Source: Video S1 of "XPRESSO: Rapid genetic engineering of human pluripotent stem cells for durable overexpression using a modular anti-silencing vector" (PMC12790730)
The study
The authors insert genes into human pluripotent stem cells with a Sleeping Beauty transposon, select with puromycin, then examine the transgenes in undifferentiated cells and in cells differentiated from them.

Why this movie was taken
It belongs to the first tests of the method. A human induced pluripotent stem cell line from a healthy control, carrying EGFP under the constitutive EF1α promoter, was differentiated into cardiomyocytes as a monolayer. EGFP (green) reports transgene expression; it is not a calcium or voltage sensor. No drug or stimulus is mentioned. The frames are split in two: bright field on the left (labelled 2x BF) and the GFP channel on the right (labelled 2x GFP), apparently of the same field. Labels are visible in the last frame but not the first; whether other fields or magnifications appear between is not known. Days of differentiation, frame interval, playback speed and scale bar are not given for the movie.

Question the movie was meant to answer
What do the differentiated cultures look like and do over time in bright field, and what is seen in the GFP channel?

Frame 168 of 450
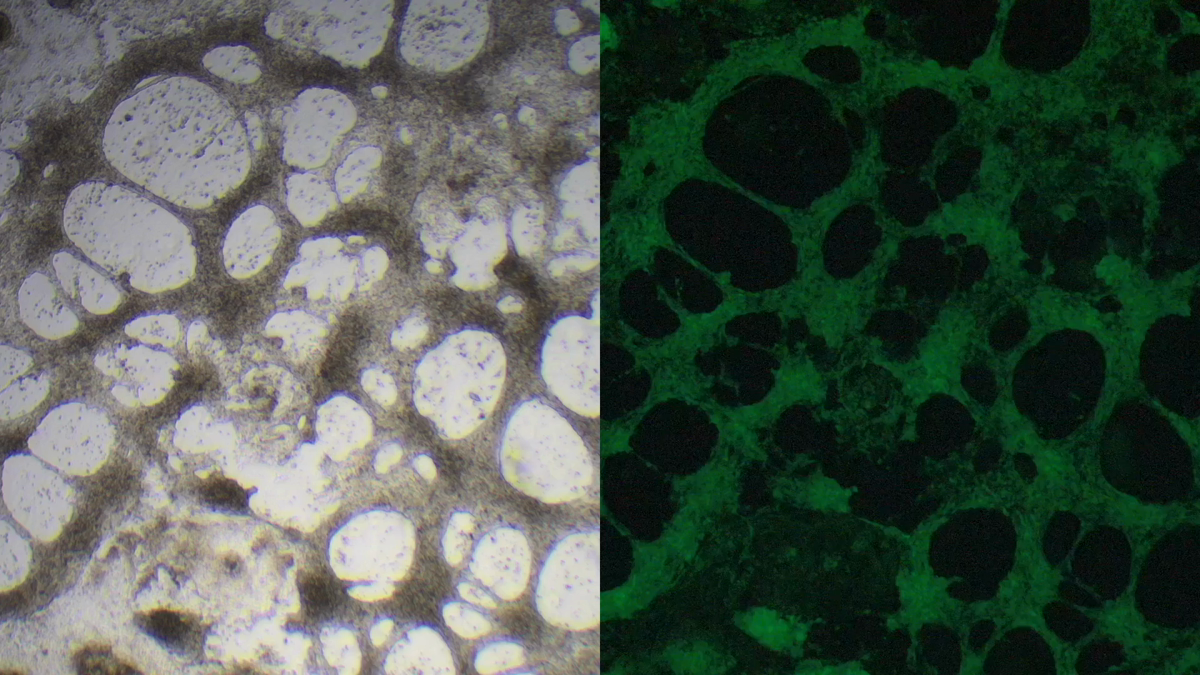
The differentiated culture has drawn itself into a connected meshwork of thick tissue strands around rounded, nearly cell-free openings. Human iPSC-derived cardiomyocytes typically couple through gap junctions, so an action potential spreads from cell to cell; calcium entry then triggers release from the sarcoplasmic reticulum, and sarcomeres shorten together, often spontaneously. The smooth, curved edges of the openings and the thin bridges between neighbours suggest a sheet under tension, probably from actomyosin pulling and contraction, although cell death and detachment during differentiation could also have opened the gaps.

EGFP driven by EF1α fills most of the meshwork and is absent from the openings, so the transgene is still expressed widely in the differentiated culture. The signal is strongest where the strands and compact clumps look dense in bright field, probably because more cells are stacked there. The ragged, thinner patches are dimmer, which could mean fewer cells, poorer health or lower expression; this view cannot separate these. Nor does EGFP identify cardiomyocytes, since any cell type carrying the transgene should express it.

The test is whether this engineered tissue beats while keeping its transgene on. One still frame cannot show beating; rhythmic displacement of strands in later frames would.

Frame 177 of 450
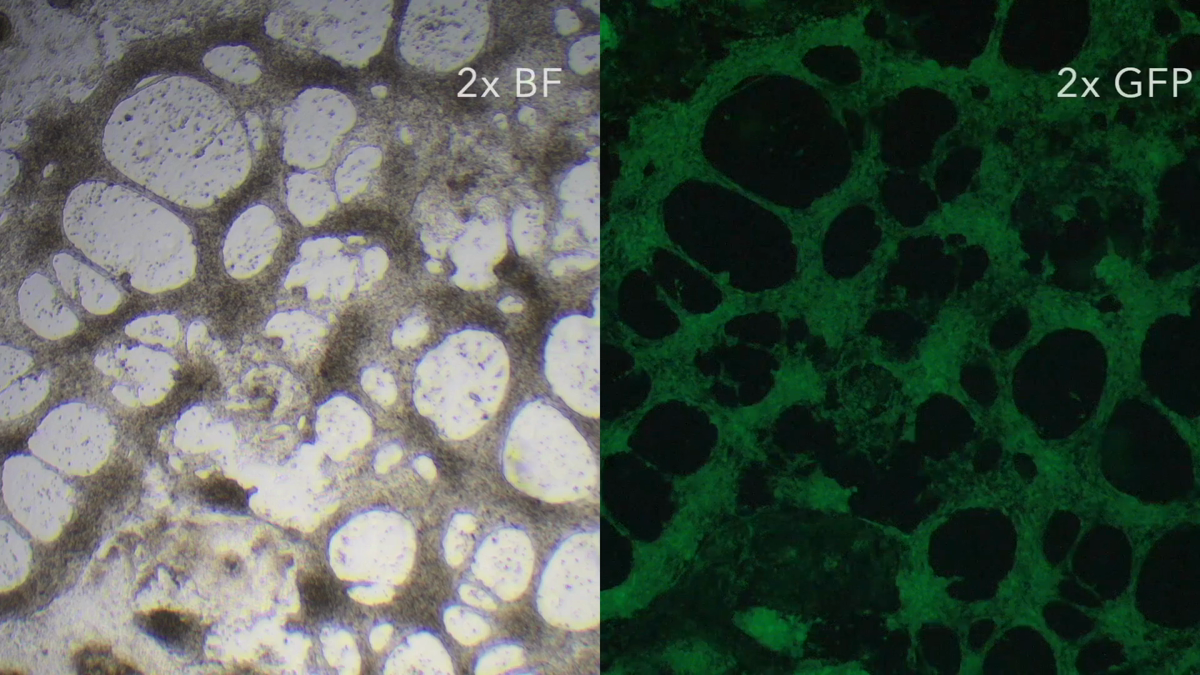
The differentiated tissue may be making a slight local mechanical movement here. In bright field, the strand between the two largest openings at the right edge of the field shifts a little outward and the nearer opening widens slightly, while the meshwork on the opposite side stays in place. Movement of one region but not the other argues against simple drift of the dish. It would fit cardiomyocytes shortening in a neighbouring strand and pulling this one, or a stretched strand recoiling as they relax. The shift is very small and no return stroke is clear, so it does not yet establish beating.

EGFP keeps the same distribution, still following the strands and leaving the openings dark. That is expected from a long-lived protein under a constitutive promoter: its level should not follow an action potential or calcium transient. Any beat in this channel should appear as moving fluorescent tissue rather than as flashes. The meshwork itself neither tears nor remodels.

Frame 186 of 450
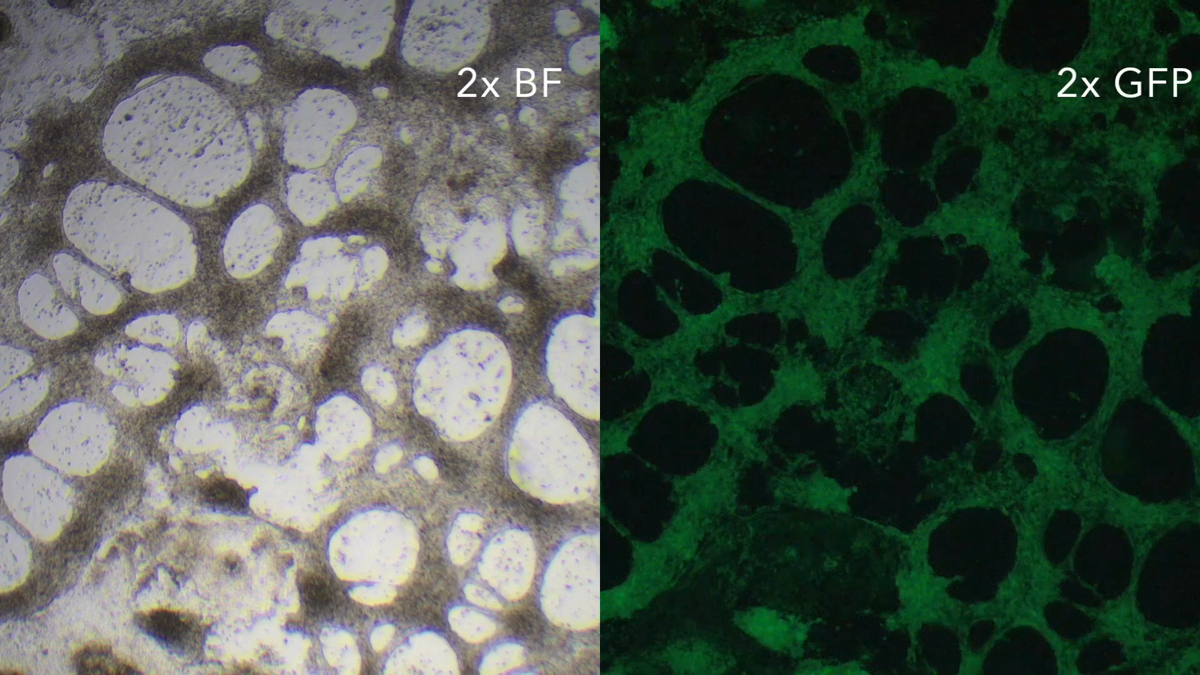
The tissue strands in this part of the meshwork keep being pulled outward, at much the same pace as before and slowing only toward the end. The strand between the two large openings moves further in the same direction, and the nearer opening is now about 13% larger than at the start; the thin bridges around the small openings below go with it. In the second half of the interval a second region joins in: the thin strand between the two openings at the upper margin jerks sideways within about six frames. The strands on the far left still barely move, and most specks inside the widening opening stay put, so dish drift is unlikely.

Two speeds suggest two processes. The abrupt jerk at the upper margin looks like a twitch, with cardiomyocytes shortening together. The slow outward slide could be a pull by contracting tissue beyond the view, or elastic recoil as tissue on the inner side relaxes. No return stroke has appeared, so rhythmic beating remains unproven.

EGFP intensity holds steady, as expected for constitutive expression. The EGFP-positive strands creep outward much less than the bright-field ones, so the two channels may not be synchronous.

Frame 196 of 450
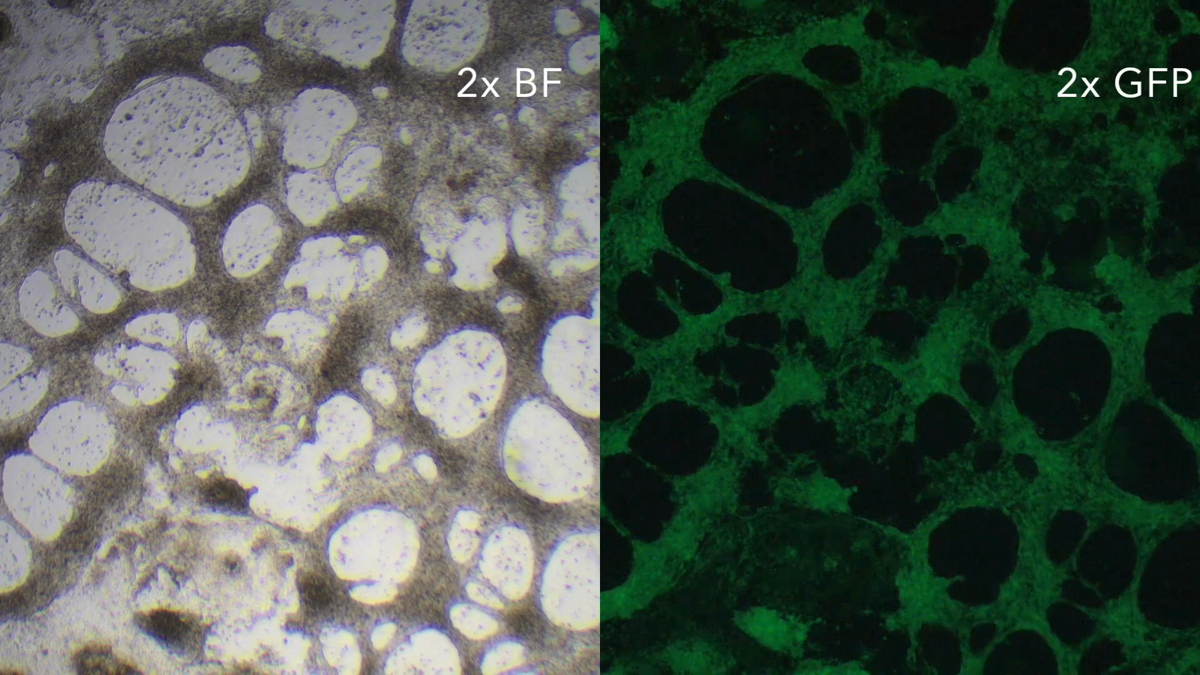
The tissue snaps back: the strand between the two large openings reaches its furthest point near frame 188, then moves inward so fast that the nearer opening loses about four-fifths of its widening in eight frames, after at least 18 frames of moving out. The reversal argues against tearing or slow remodelling and makes beating likely, though a second cycle is needed to show rhythm.

The speed matters for what drives it. Isolated iPSC-derived cardiomyocytes usually shorten faster than they relax [PMC3984432], so the quick inward stroke is probably at least partly active shortening of tissue on the inner side, and the slow outward one relaxation, a pull from further out, or both. Pure recoil remains possible.

The contraction is not confined to this corner. Strands between the openings on the opposite side, quiet until now, jerk as well, by less than half as much, while the rounded opening lower in the meshwork is still near its widest. Different regions therefore make their strokes at different moments.

The EGFP-positive strands around the matching openings now shift outward, opposite to bright field. This supports separate recording of the channels and shows that the moving tissue itself carries the transgene product, at steady brightness.

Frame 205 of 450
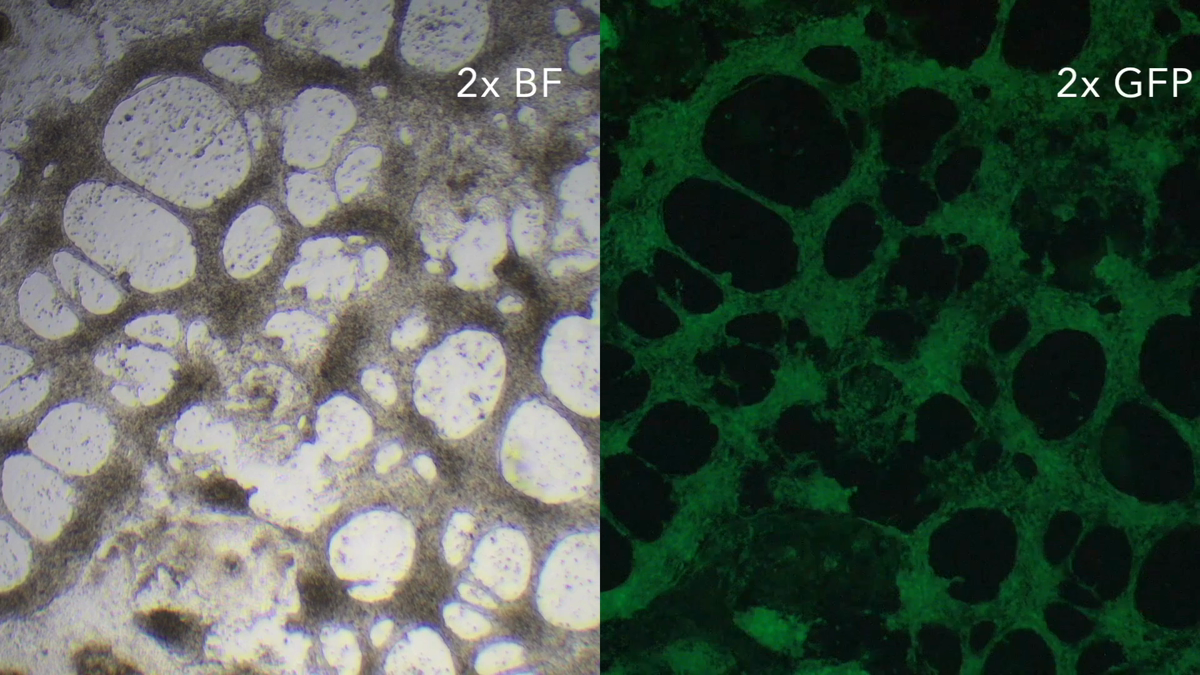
The quick inward stroke now reaches the lower meshwork. The strand between the two large openings has nearly finished its return and almost stops, but the bridges around the small openings below and the rounded opening lower in the meshwork make their main inward stroke here, centred about six frames after that of the strand. On the opposite side, the strands that jerked a moment ago slide back more slowly. The tissue as a whole is thus not at rest; each part has its own quick stroke and slower reversal, in the order upper margin, opposite side, strand, lower meshwork.

Such an order could come from an action potential spreading through gap junctions, from several sites starting to contract, or from one contracting part tugging the next. In other iPSC-derived cardiomyocyte sheets, contraction can start at several sites and need not follow the order of excitation [PMC7511828], so motion alone cannot trace the impulse. A second bright-field cycle is still needed to show rhythm.

The EGFP-positive strands around the matching openings, which had shifted outward, also snap back inward. The EGFP-expressing tissue has made its own out-and-back movement, offset in time from bright field, at about the same brightness.

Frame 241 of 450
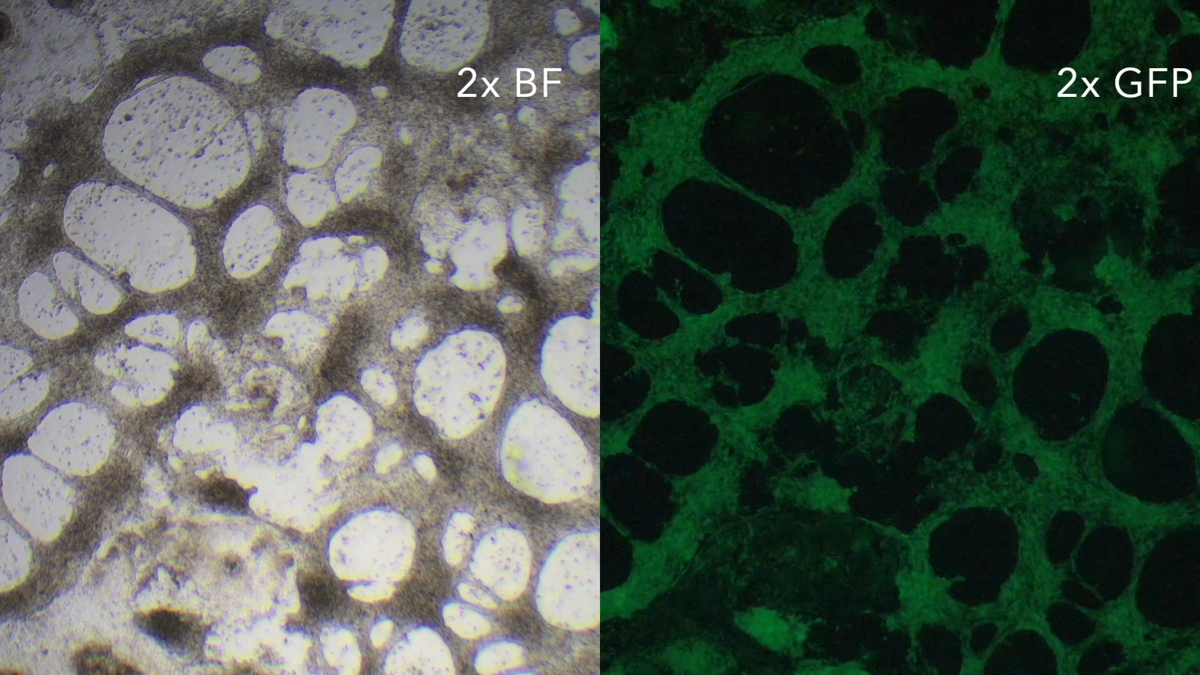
The tissue beats again. In bright field, the strand between the two large openings slides outward until about frame 223, roughly 36 frames after its previous peak, then returns in about half the time and is near its starting position by the end. This supplies the second cycle I was waiting for and supports repeated beating, most likely from cardiomyocytes firing action potentials and shortening together. No stimulus is mentioned, so the drive is probably spontaneous. Unknown playback speed prevents a beat rate, and two cycles say little about regularity.

The regional order also repeats: the upper-margin strand jerks first, then the strands on the opposite side, then the strand between the large openings snaps inward, and the lower meshwork follows. The same sequence in two beats means these parts share one rhythm, through electrical coupling, mechanical pulling or both. The openings regain their size and the thin bridges stay intact, so the deformation is largely elastic, without visible damage.

EGFP keeps its distribution and brightness. Its strands peak outward near frame 235 and are about halfway back at the end, while bright field is near rest, again consistent with separately timed clips of tissue that expresses the transgene as it beats.

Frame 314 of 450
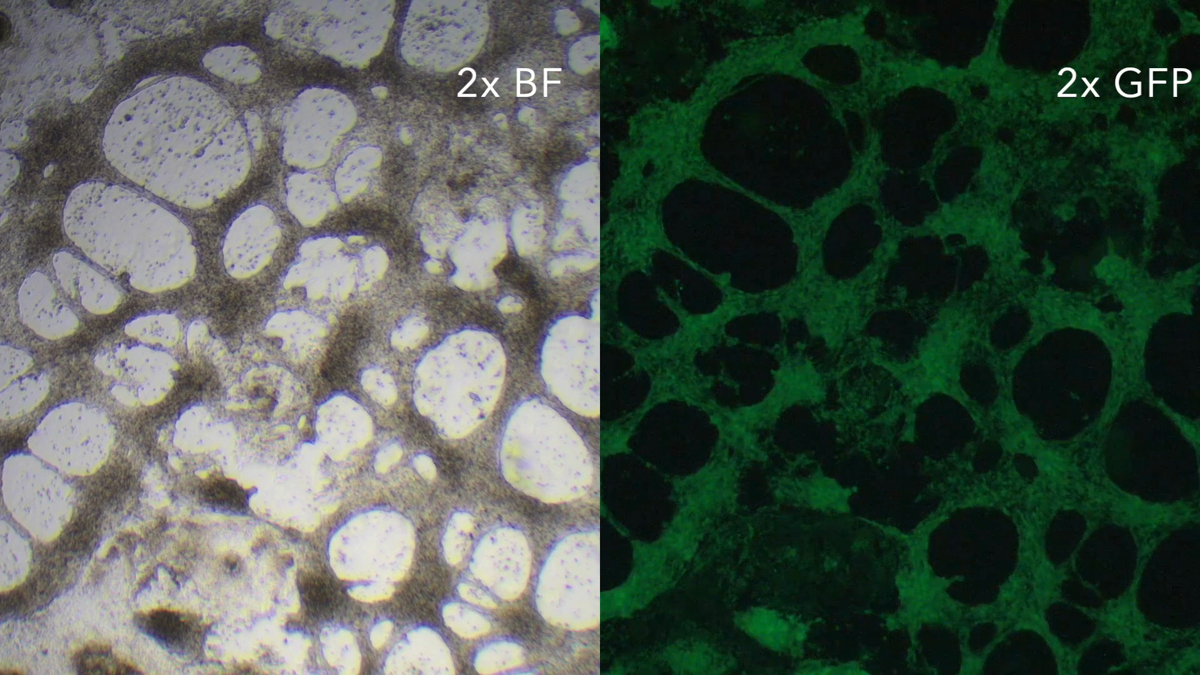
The tissue keeps a steady beat, completing two bright-field cycles here. The strand between the two large openings is furthest out near frames 260 and 296, so its peaks stay about 37 frames apart, as expected if pacemaker-like cells trigger coupled cardiomyocytes fairly regularly. Each time it slides out slowly and comes back in about half the time. The nearer opening widens by about 13% because its outer rim moves while its inner rim stays almost fixed, so strain is concentrated across this gap, next to a firmly attached or weakly contracting rim.

The strokes have the same size as earlier ones, with no visible fatigue or tearing. Strands on the opposite side twitch in every beat too, over a shorter distance.

EGFP remains widespread and equally bright. Its strands are furthest out near frames 275 and 314, about 39 frames apart, a slightly longer period than in bright field. The gap between the two channels therefore grows from beat to beat, which one simultaneous recording could not produce. The EGFP clip probably shows the same tissue at another time, beating a little more slowly, or played at a slightly different speed. Transgene expression and contraction coexist in this culture.

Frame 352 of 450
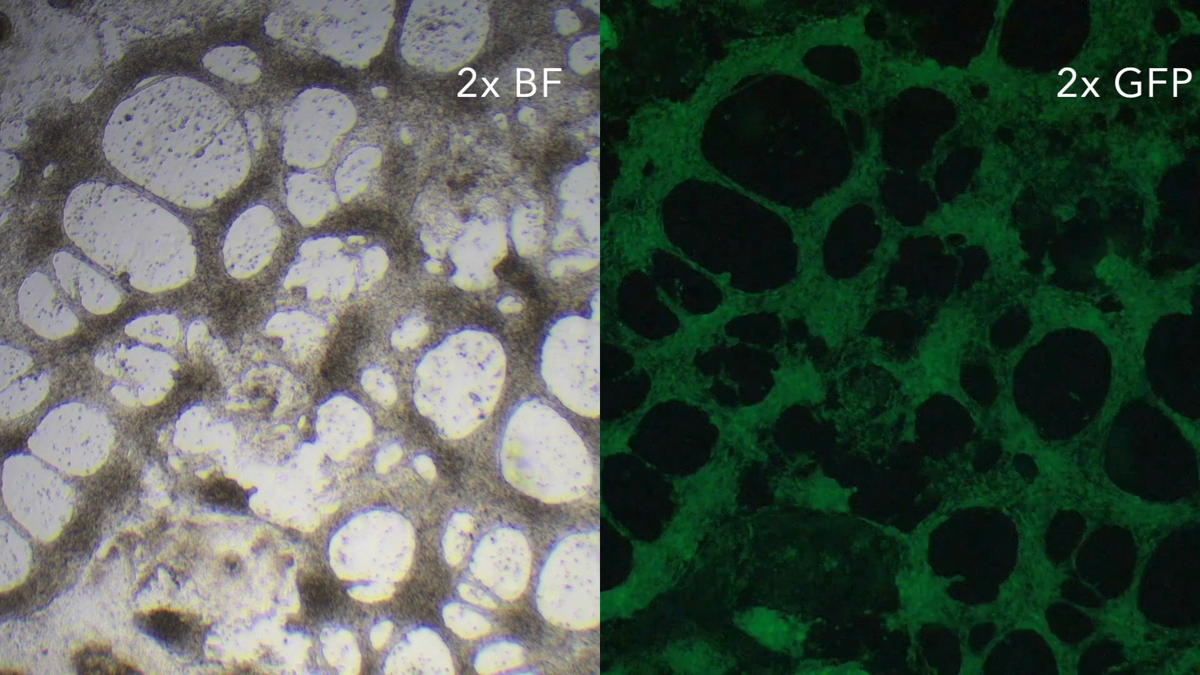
The tissue goes on beating without obvious damage. The strand between the two large openings again slides outward, peaks near frame 333 and snaps back, and by the end the openings, thin bridges and dense clumps match their earlier resting shapes. Successive contractions therefore leave no obvious tear or compaction, as expected if cardiomyocytes stay coupled and anchored in an elastic meshwork. The strands on the opposite side also twitch in this beat, over roughly a third of the distance, so contraction or its pull reaches most of the meshwork. Only the ragged lower-left area stays essentially still. Differences in attachment or contractile cell content could explain this, although neither can be measured here.

EGFP keeps the same distribution and brightness, so this beating tissue retains its transgene product. In other work, one transgene was silenced when stem cells became cardiomyocytes while fluorescent reporters with the same promoters and insertion sites stayed active [PMC10876724]. The widespread signal argues against complete silencing here, but the dim patches could still include partial silencing. This short recording cannot test stability over days, because EGFP itself is long-lived.

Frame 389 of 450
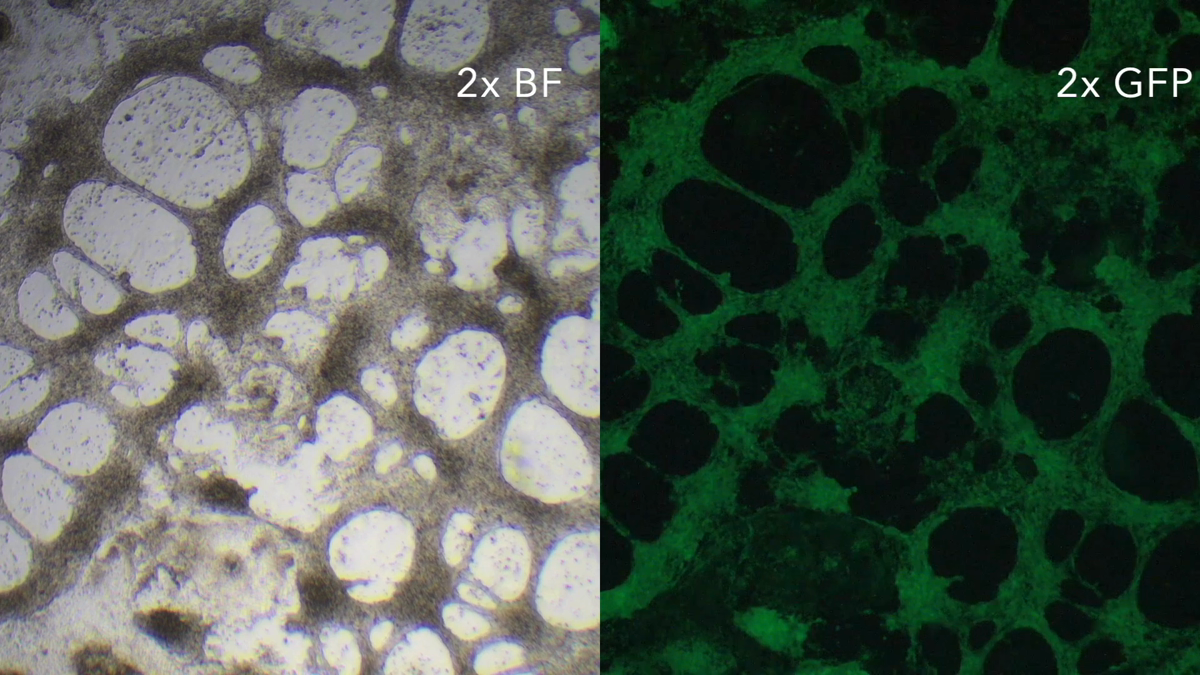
The tissue beats again in the same regional order, and the delays between its parts are now clear. In bright field the upper-margin strand jerks first, the strands on the opposite side follow, the nearer large opening snaps narrower about ten frames after the upper margin, and the rounded opening lower in the meshwork closes about six frames after that. The whole sequence takes nearly half a beat. Slow or winding conduction through the strands, several starting sites, or contracting parts stretching their neighbours could each cause such delays. Motion cannot distinguish these or show how an action potential spreads.

The EGFP clip adds a clue. There, the upper-margin strand and the nearer opening make their quick strokes only about two frames apart, and the opposite side comes last. The timing between regions therefore differs between the two recordings, so it is not fixed by the shape of the meshwork alone; a shift of the leading pacemaker site is one possible reason.

By the end, the openings, thin bridges and dense clumps closely match their earlier resting shapes, with no new tear. EGFP keeps the same dim patches, which are a stable feature of this recording, whether from sparse cells, poor health or partial silencing, and not a product of the beat.

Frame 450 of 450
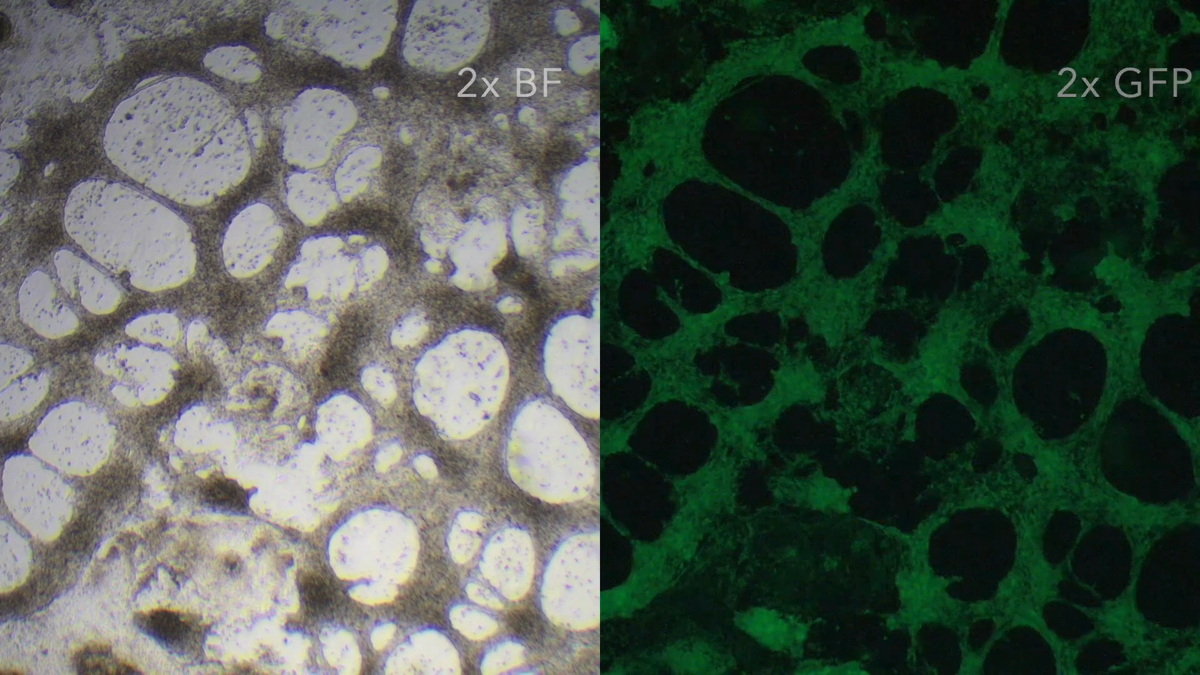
The tissue is caught in mid-stroke as the movie ends. After one outward stroke, peaking near frame 407, it returns and is drawn outward again to a peak near frame 445. As before, the strand between the two large openings slides out slowly, turns, and is already snapping back: the nearer opening has lost over a third of its widening in the last five frames. This probably follows one excitation cycle, with calcium entry and release driving sarcomere shortening and calcium reuptake allowing relaxation; the quick inward stroke probably includes active shortening. The spacing matches earlier beats and fits sustained spontaneous pacing.

The beats are not identical copies. The delay from the upper-margin jerk to the strand's return is slightly longer than in the first beats, and the resting position of the upper-margin strand has crept by about a third of its stroke. A single looped beat would not change in this way.

EGFP stays widespread and equally bright. Its strands are near rest while the bright-field strands are still outward, which fits two separately timed recordings of one tissue.

Overall, the movie shows that the differentiated culture contracts and relaxes repeatedly while expressing EGFP broadly. It does not show cardiomyocyte purity, electrical function or normal contractility, which would need cell markers, voltage or calcium recordings, and an unmodified control.

